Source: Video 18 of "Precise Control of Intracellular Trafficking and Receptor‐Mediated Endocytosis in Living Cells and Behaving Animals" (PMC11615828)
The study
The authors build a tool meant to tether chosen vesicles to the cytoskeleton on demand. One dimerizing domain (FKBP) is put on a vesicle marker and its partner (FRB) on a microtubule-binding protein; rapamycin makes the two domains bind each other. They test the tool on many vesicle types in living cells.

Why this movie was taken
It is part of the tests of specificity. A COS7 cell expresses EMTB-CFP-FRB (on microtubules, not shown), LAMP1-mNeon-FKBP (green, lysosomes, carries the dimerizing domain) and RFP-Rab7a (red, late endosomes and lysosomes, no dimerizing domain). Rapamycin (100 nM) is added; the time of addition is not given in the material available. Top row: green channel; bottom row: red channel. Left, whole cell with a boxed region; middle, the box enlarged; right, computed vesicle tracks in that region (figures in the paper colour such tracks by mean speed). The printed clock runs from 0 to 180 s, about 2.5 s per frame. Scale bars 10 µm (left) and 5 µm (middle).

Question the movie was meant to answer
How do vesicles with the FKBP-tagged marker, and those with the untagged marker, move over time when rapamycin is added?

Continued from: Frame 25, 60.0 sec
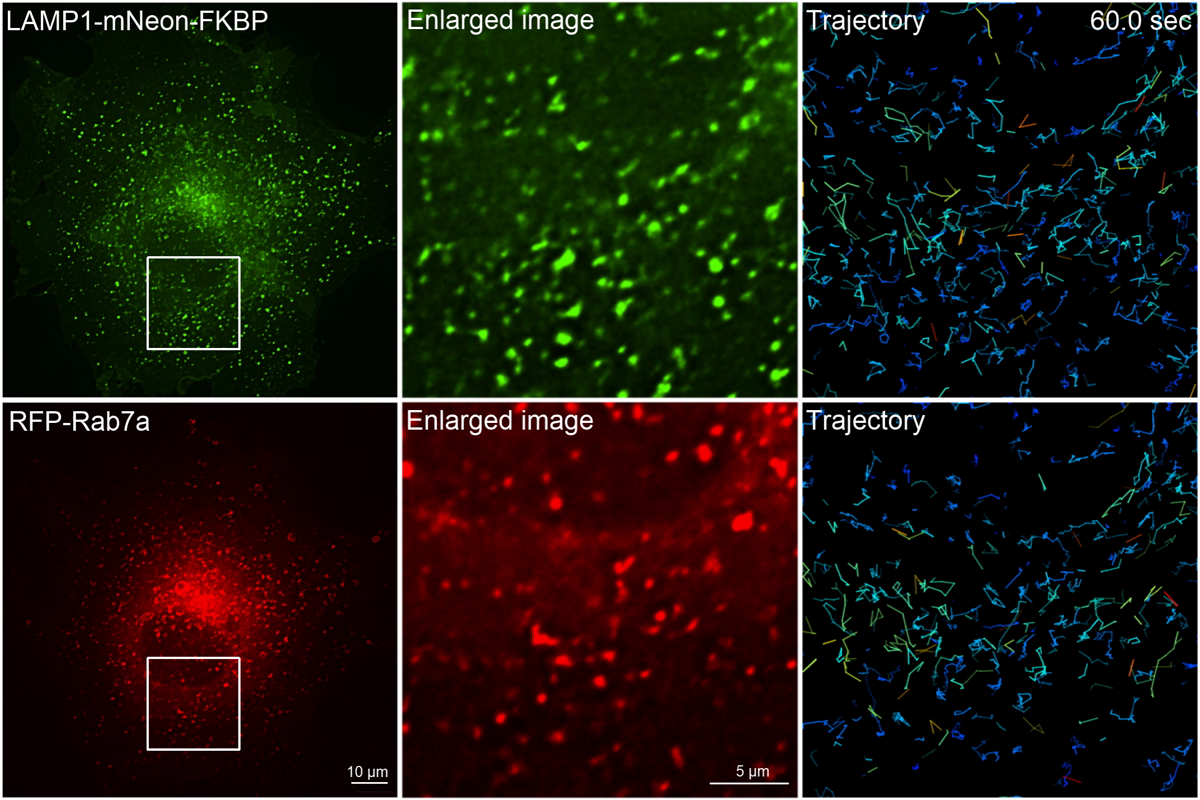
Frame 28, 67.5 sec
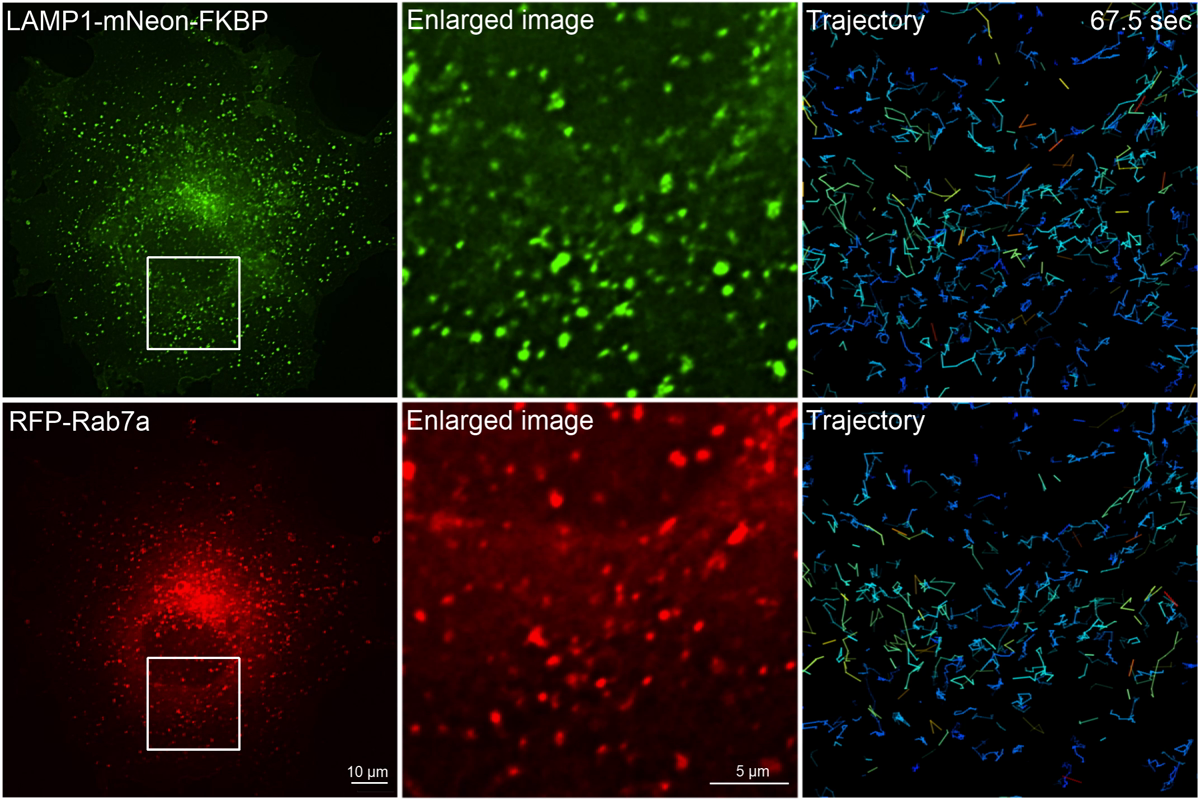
Motor transport remains vigorous at 67.5 s. The Rab7a rod at the nuclear rim leaves its beaded chain and travels along its own long axis. It covers about 3 µm between 62.5 and 65 s, roughly 1 µm/s, then slows to about 0.4 µm/s, which fits dynein or kinesin on a microtubule. A dimmer LAMP1 rod of the same shape follows the same path in the same exposures, so one organelle carrying both markers probably made the run. The large Rab7a body beyond it stretches along a similar axis and briefly projects a forked tail at 65 s, probably a tubule pulled out that then recoils, or a passing vesicle.

LAMP1 membranes are pulled elsewhere too: a faint line several micrometres long appears at 65 s and gives way to scattered puncta, fitting a short-lived tubule or a fast vesicle. The thin LAMP1 bridge seen at 60 s disappears, yet both ends stay about 2 µm apart, so it was not a lasting link.

The rod's run shows that membrane bearing LAMP1-FKBP still moves freely, and that Rab7a and LAMP1 tracks are not independent samples. Some LAMP1 vesicles also start fast tracks, and most in both populations still jiggle.

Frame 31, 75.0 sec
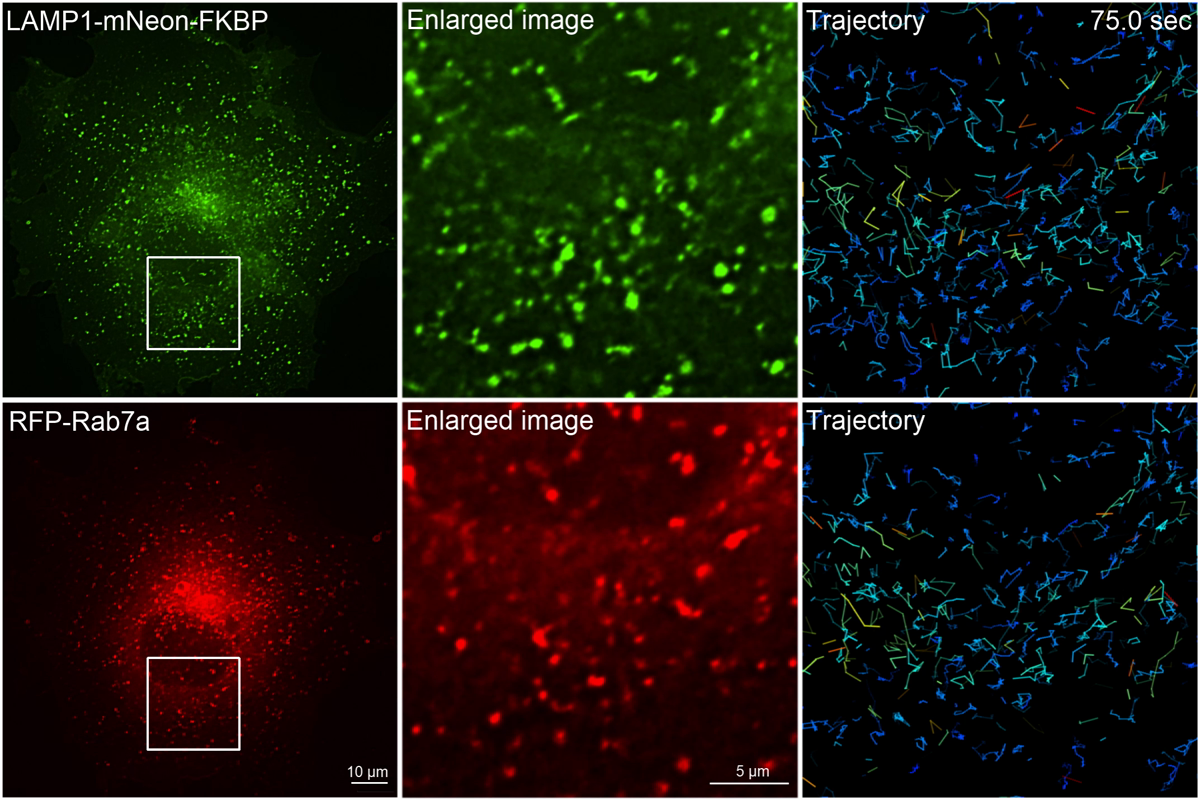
LAMP1 membranes now look more often stretched or strung in lines: clearly elongated bodies rise from about 10% of the bright ones earlier to about 17–20% around 75 s, while those with Rab7a change little. Several tagged bodies that were round at 67.5 s are rods, short chains or end-to-end pairs. Motors drawing out tubules, or vesicles queuing on a track, would do this. Tethers zipping membrane onto microtubules could look similar, but they should also slow the vesicles, and they move as much as before.

A thin LAMP1 streak about 2.5 µm long appears at 70 s; a similar one lies roughly 4 µm away along nearly the same axis at 72.5 s, then shortens and bends by 75 s. It has no clear Rab7a counterpart. If it is one carrier, it ran fast and then slowed; two carriers remain possible.

Rab7a membranes also change shape: one vesicle acquires a beaded tail, two bodies join into a curved one, and the earlier rod becomes compact and nearly stops. Slowing alone is therefore not evidence of tethering.

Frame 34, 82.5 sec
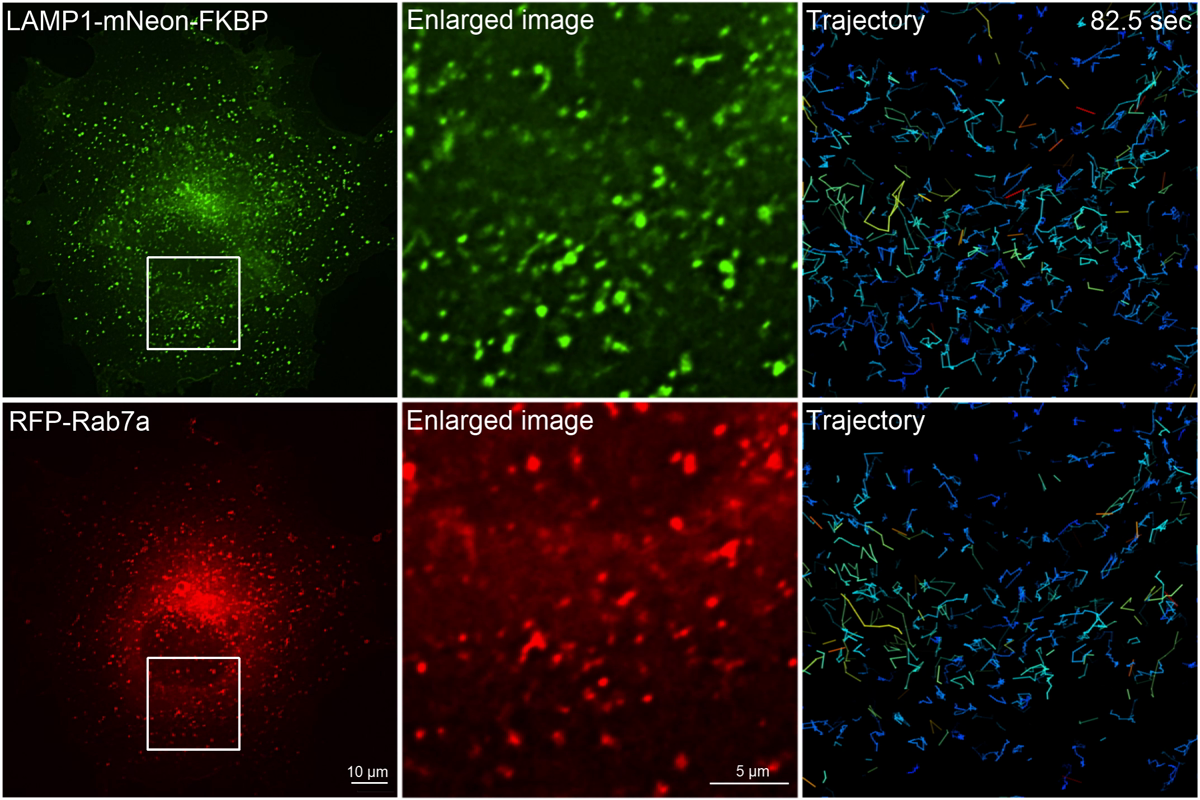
Vesicles in both populations keep moving, so the stretched LAMP1 shapes seen at 75 s do not mark a brake. Individual chains turn over: one end-to-end pair opens by 77.5 s, and one member probably then moves more than 1 µm away by 82.5 s, at roughly 0.5 µm/s, although its neighbours make the match uncertain. A rod nearby beads, bends and fades. Elongated LAMP1 bodies stay about as frequent as at 75 s, so new ones form as old ones break up. Short-lived tubules or vesicles queuing on a track fit this turnover better than membrane zipping steadily onto microtubules. The largest tagged bodies still mostly hold position.

A Rab7a body over the nucleus travels about 2 µm toward the juxtanuclear cluster at roughly 0.3 µm/s. It becomes two-lobed, then a curved rod, then a compact oval, as if a motor, probably dynein given the direction, pulled one end ahead and the rest caught up; a passing vesicle could also alter the outline. LAMP1 puncta lie beside or on it along the way, so it is probably shared membrane. Another Rab7a rod lengthens by 80 s, then forks.

Few fast tracks are added in either channel, so selective LAMP1 braking remains undetected.

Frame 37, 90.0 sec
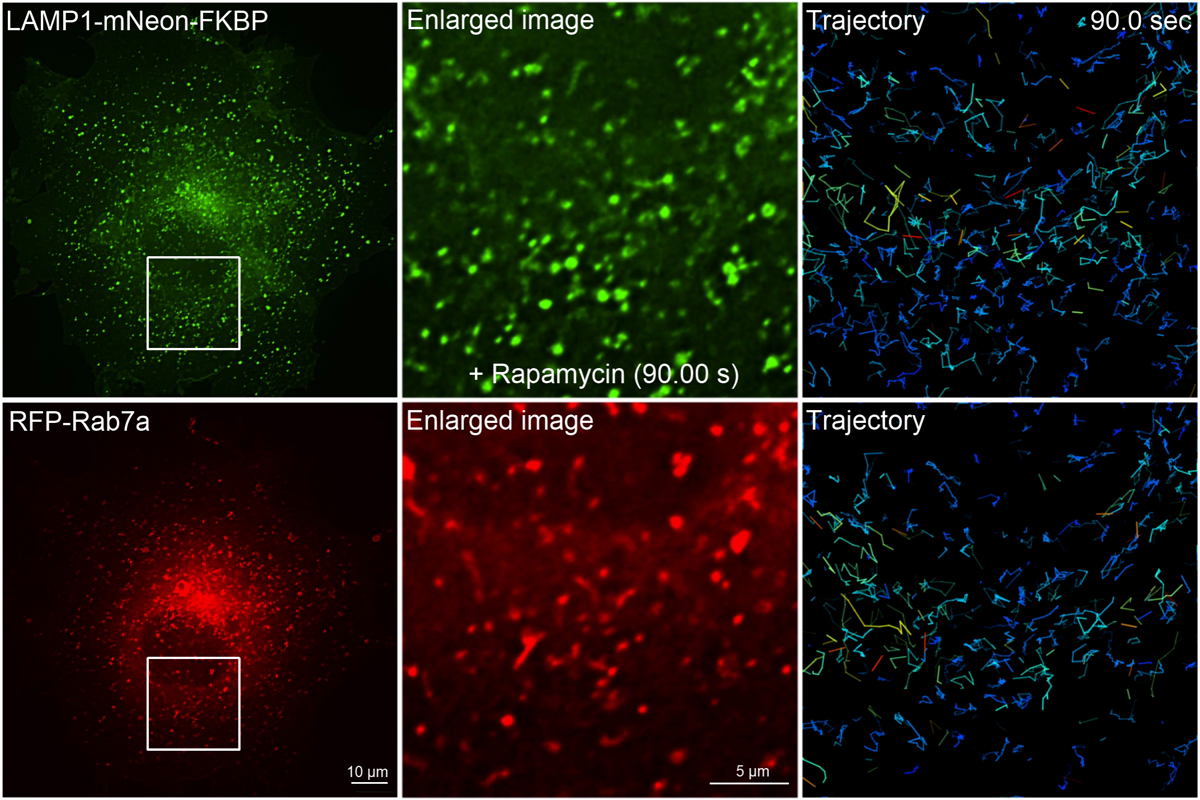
Rapamycin reaches the cell only now: the movie marks its addition at 90 s, so everything before was baseline, with motors working against no drug-induced tether. The rods, chains and stationary bodies seen so far reflect ordinary lysosome and late-endosome behaviour. In this baseline both populations behave alike: typical steps are about 0.2 µm per 2.5 s, and roughly half of the bright vesicles stay within 0.25 µm from one exposure to the next.

The last seconds before addition show the same mix. Each marker gains a few fast tracks while most vesicles jiggle. The forked Rab7a body at the nuclear rim rounds into an oval, and another branched one draws out into a straight rod by 87.5 s, probably through tubule recoil and pulling along a microtubule, or through neighbours leaving and arriving. Two adjacent LAMP1 bodies become a beaded cluster by 90 s, without proof of fusion.

This baseline makes a before-and-after comparison possible. Rapamycin must still enter and bridge FKBP to FRB, so no effect can be read from this frame. A selective tether should shorten LAMP1 runs more than Rab7a runs, except where the membranes are shared.

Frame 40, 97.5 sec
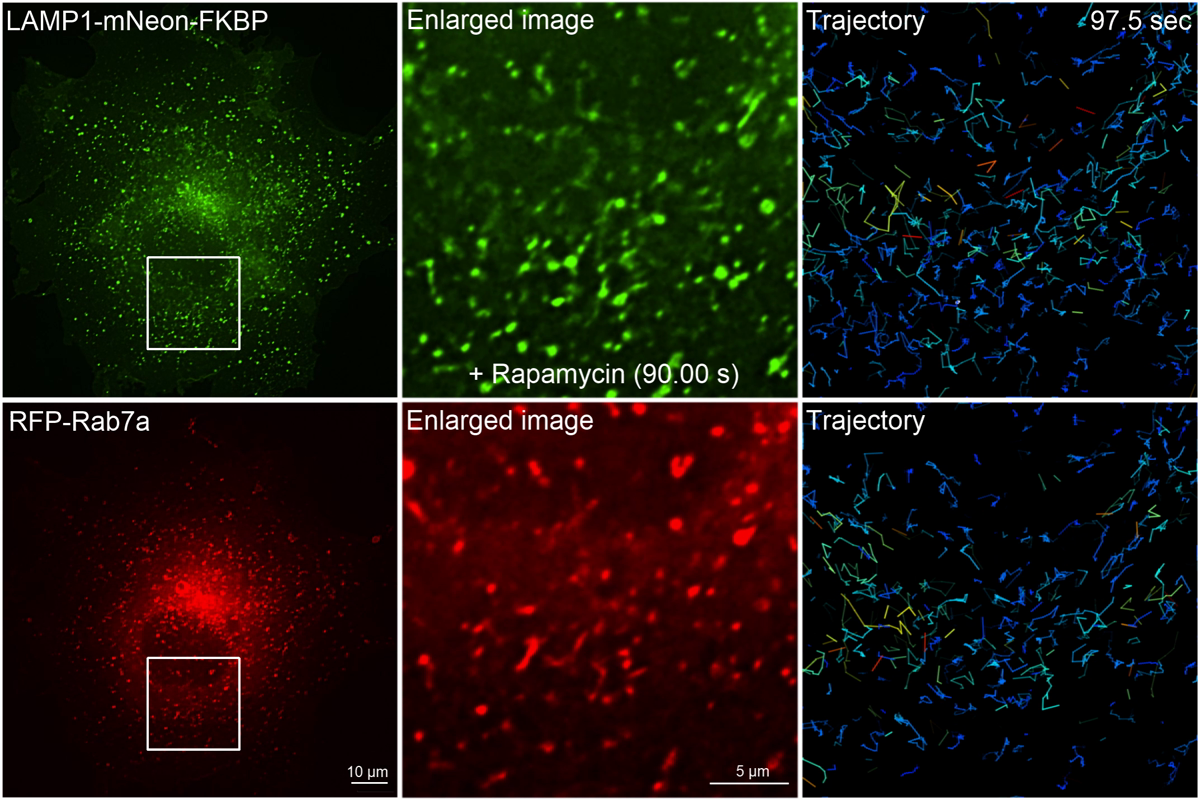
The brake begins to bite within 5–7.5 s of rapamycin. Motion is unchanged until about 95 s, but between 95 and 97.5 s nearly two-thirds of the bright vesicles stay within 0.25 µm, against about half before the drug, and the rise is the same for LAMP1 and Rab7a. FKBP–FRB bonds forming between LAMP1 and EMTB-coated microtubules could act this fast: in other cells, rapamycin moved FKBP-tagged proteins onto mitochondria within 3–9 s [PMC2845799].

At the nuclear rim a straight LAMP1 streak about 2 µm long appears at 92.5 s and is still there at 97.5 s, whereas similar streaks before the drug shifted or bent within seconds. A few LAMP1 bodies grow short tails at 97.5 s, as if partly anchored membrane were drawn out by its own motors. Elongated bodies are no more common than before the drug, so general zipping of lysosomes along microtubules is not shown. New fast LAMP1 tracks still start, so not every vesicle is held.

Rab7a slowing alongside LAMP1 is expected if most Rab7a organelles also carry LAMP1-FKBP; a disturbance on drug addition could contribute. Selectivity is therefore not yet shown.

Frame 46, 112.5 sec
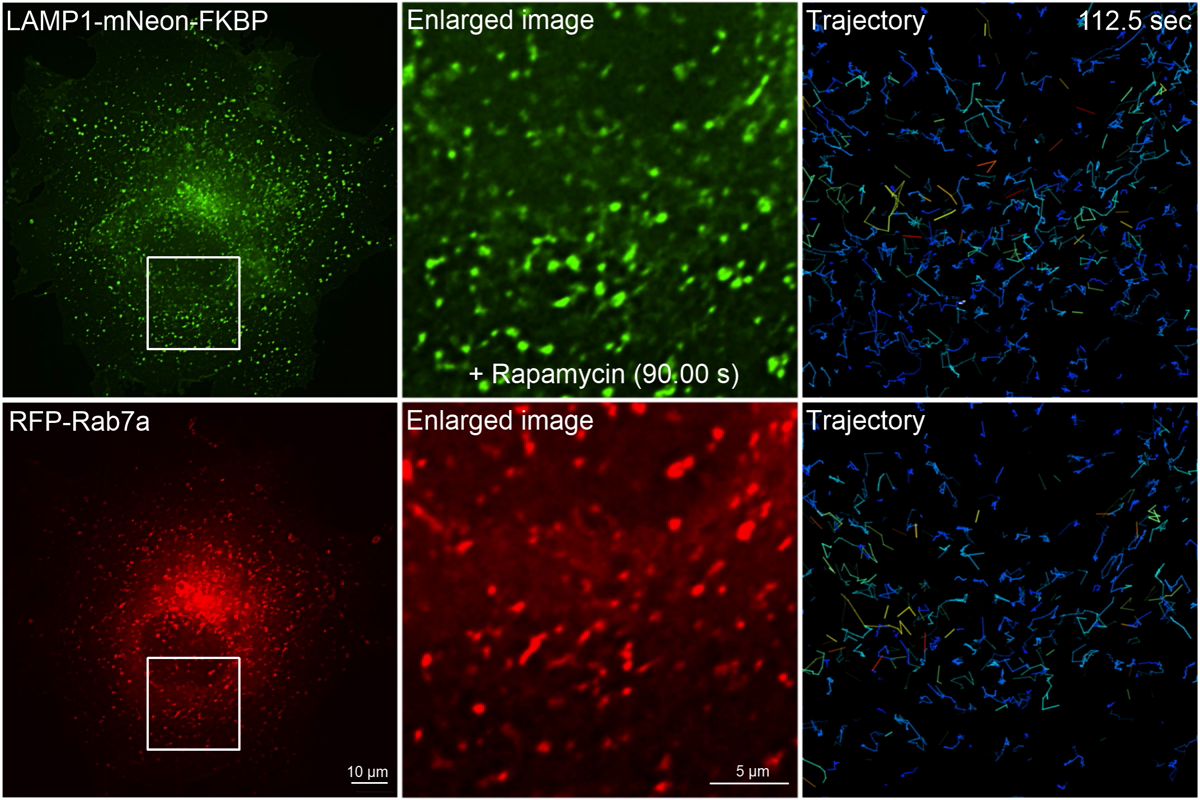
Rapamycin now appears to be locking LAMP1 membranes in place. The slowing is half complete about 10–12 s after addition and about 90% complete by 112.5 s. From 105 s most lysosomes, rods and short chains reappear with little displacement, and the streak at the nuclear rim persists. Baseline rods broke up within seconds, so FKBP–FRB crosslinks accumulating on each membrane probably now outweigh motor force. I see no clear new fast LAMP1 runs among the vesicles.

Rab7a stops on the same time course, as expected if the same organelles are being caught: most bright Rab7a puncta still coincide with LAMP1. A horseshoe-shaped Rab7a body over the nucleus, which LAMP1 outlines too, closes into an elongated one almost in place, so tethered membrane can still deform. Short Rab7a rods lie more nearly parallel than before the drug, probably where shared membrane is held along microtubules. A nonspecific effect of adding drug is also possible from this cell alone.

Some older tracks fade or vanish, so fast tracks that remain on display describe earlier motion.

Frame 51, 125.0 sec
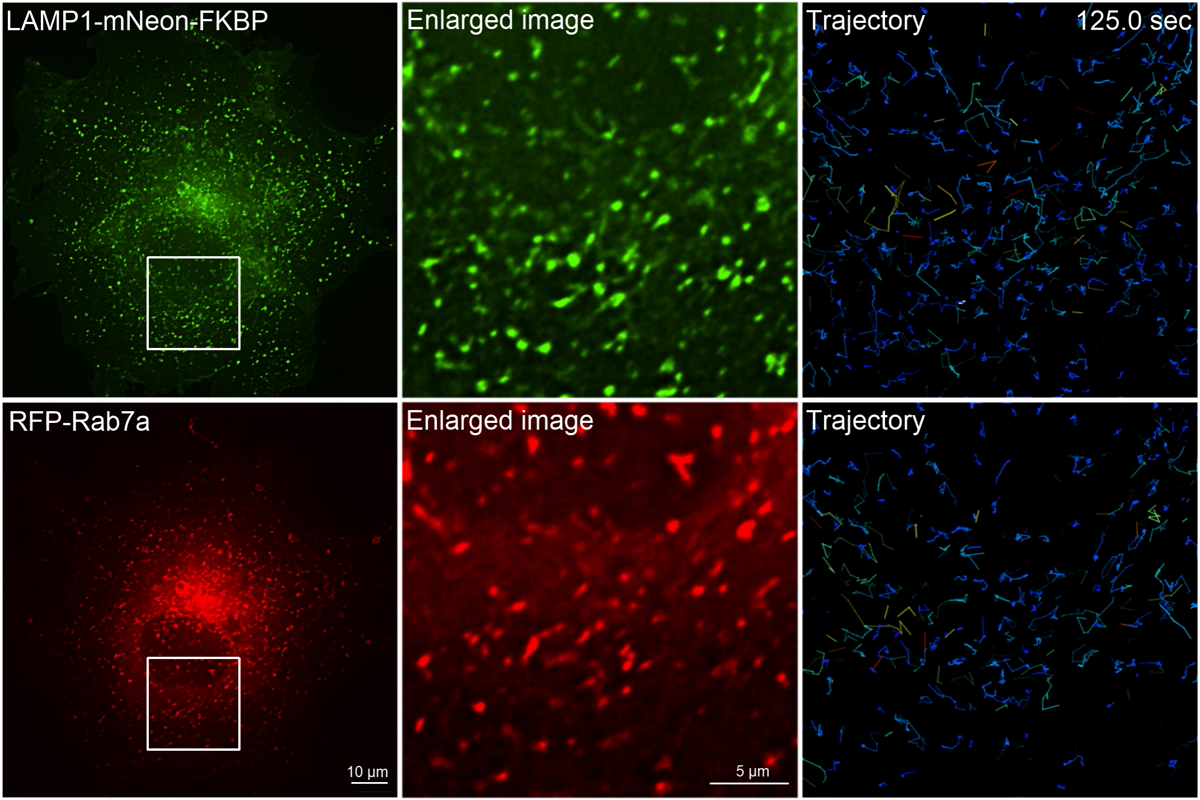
Tethering holds through 125 s: LAMP1 lysosomes reappear at almost the same positions in successive exposures, and the curved streak at the nuclear rim stays put. I see no clear new fast LAMP1 run, whereas baseline chains rearranged within seconds. Force has not vanished, because one anchored teardrop slowly lengthens into a spindle while barely moving. Its motors may be stretching free membrane, or more FKBP–FRB bonds may be zipping it along a microtubule.

Most Rab7a vesicles also remain in place, so the marker without FKBP is largely arrested too. One large Rab7a body over the nucleus shows why: its two-lobed form becomes branched from 117.5 s and Y-shaped by about 122.5–125 s, with arms about 1 µm long, and LAMP1 takes the same Y shape at the same time. This organelle, or cluster of organelles, carries LAMP1-FKBP as well. Pulling or zipping along crossing microtubules could produce the Y, as could neighbouring vesicles meeting. Membrane is thus still remodelling locally where long-range transport has nearly ceased.

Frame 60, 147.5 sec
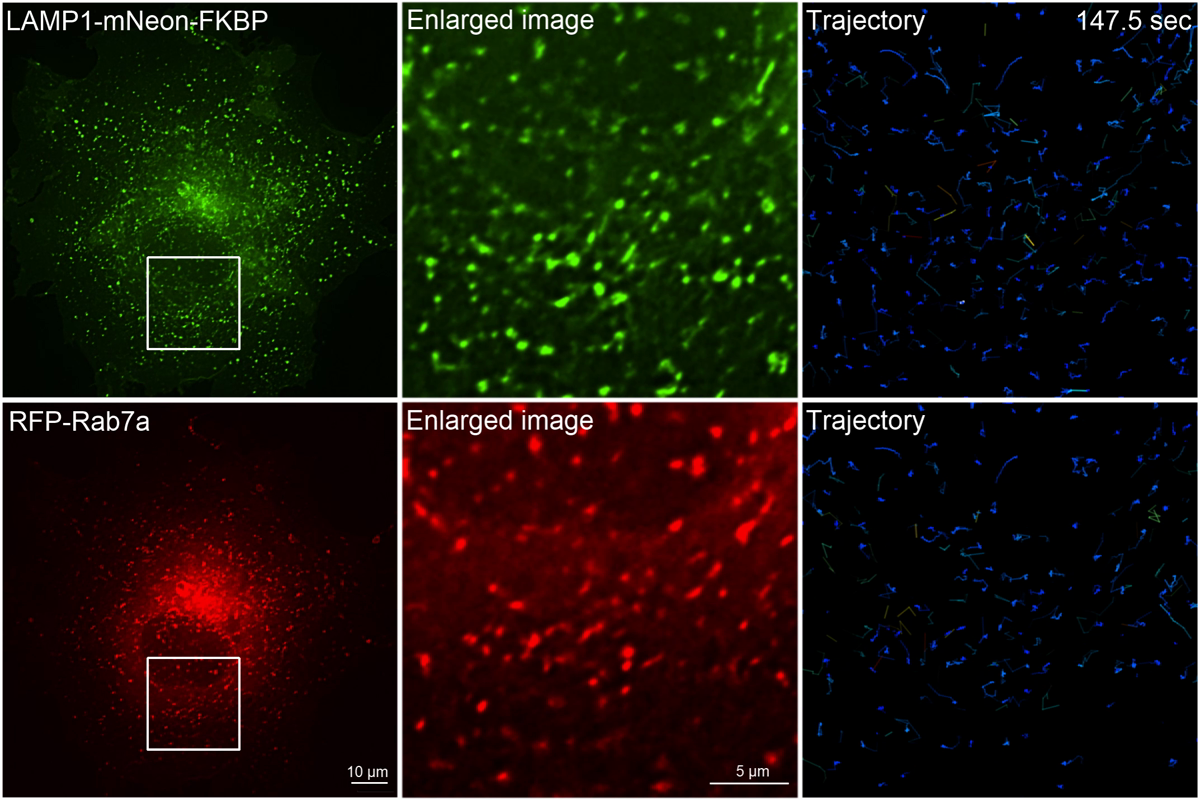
The tether keeps holding for nearly a minute after rapamycin addition: most LAMP1 lysosomes stay at the same sites from 125 to 147.5 s, and the long streak at the nuclear rim persists, becoming straighter. Older fast tracks fade and few replace them, leaving mostly short, slow paths, as expected if accumulated FKBP–FRB bonds resist dynein and kinesin. Arrest is not complete. By 140 s LAMP1 gains a small fast zigzag track and a longer, moderately fast one, perhaps from lightly crosslinked vesicles, though linking errors could create the zigzag.

Rab7a is similarly quiet, which fits organelles that share LAMP1-FKBP, although this interval alone cannot exclude a general drug effect. The Y-shaped body shortens its arms step by step into a compact, three-lobed group, almost in place, and LAMP1 resolves into separate puncta at matching lobes. Tubules retracting under membrane tension would fit the Rab7a outline, but the separate LAMP1 puncta make a cluster of adjoining vesicles more plausible than I implied at 125 s. Local membrane rearrangement therefore continues without long-range transport.

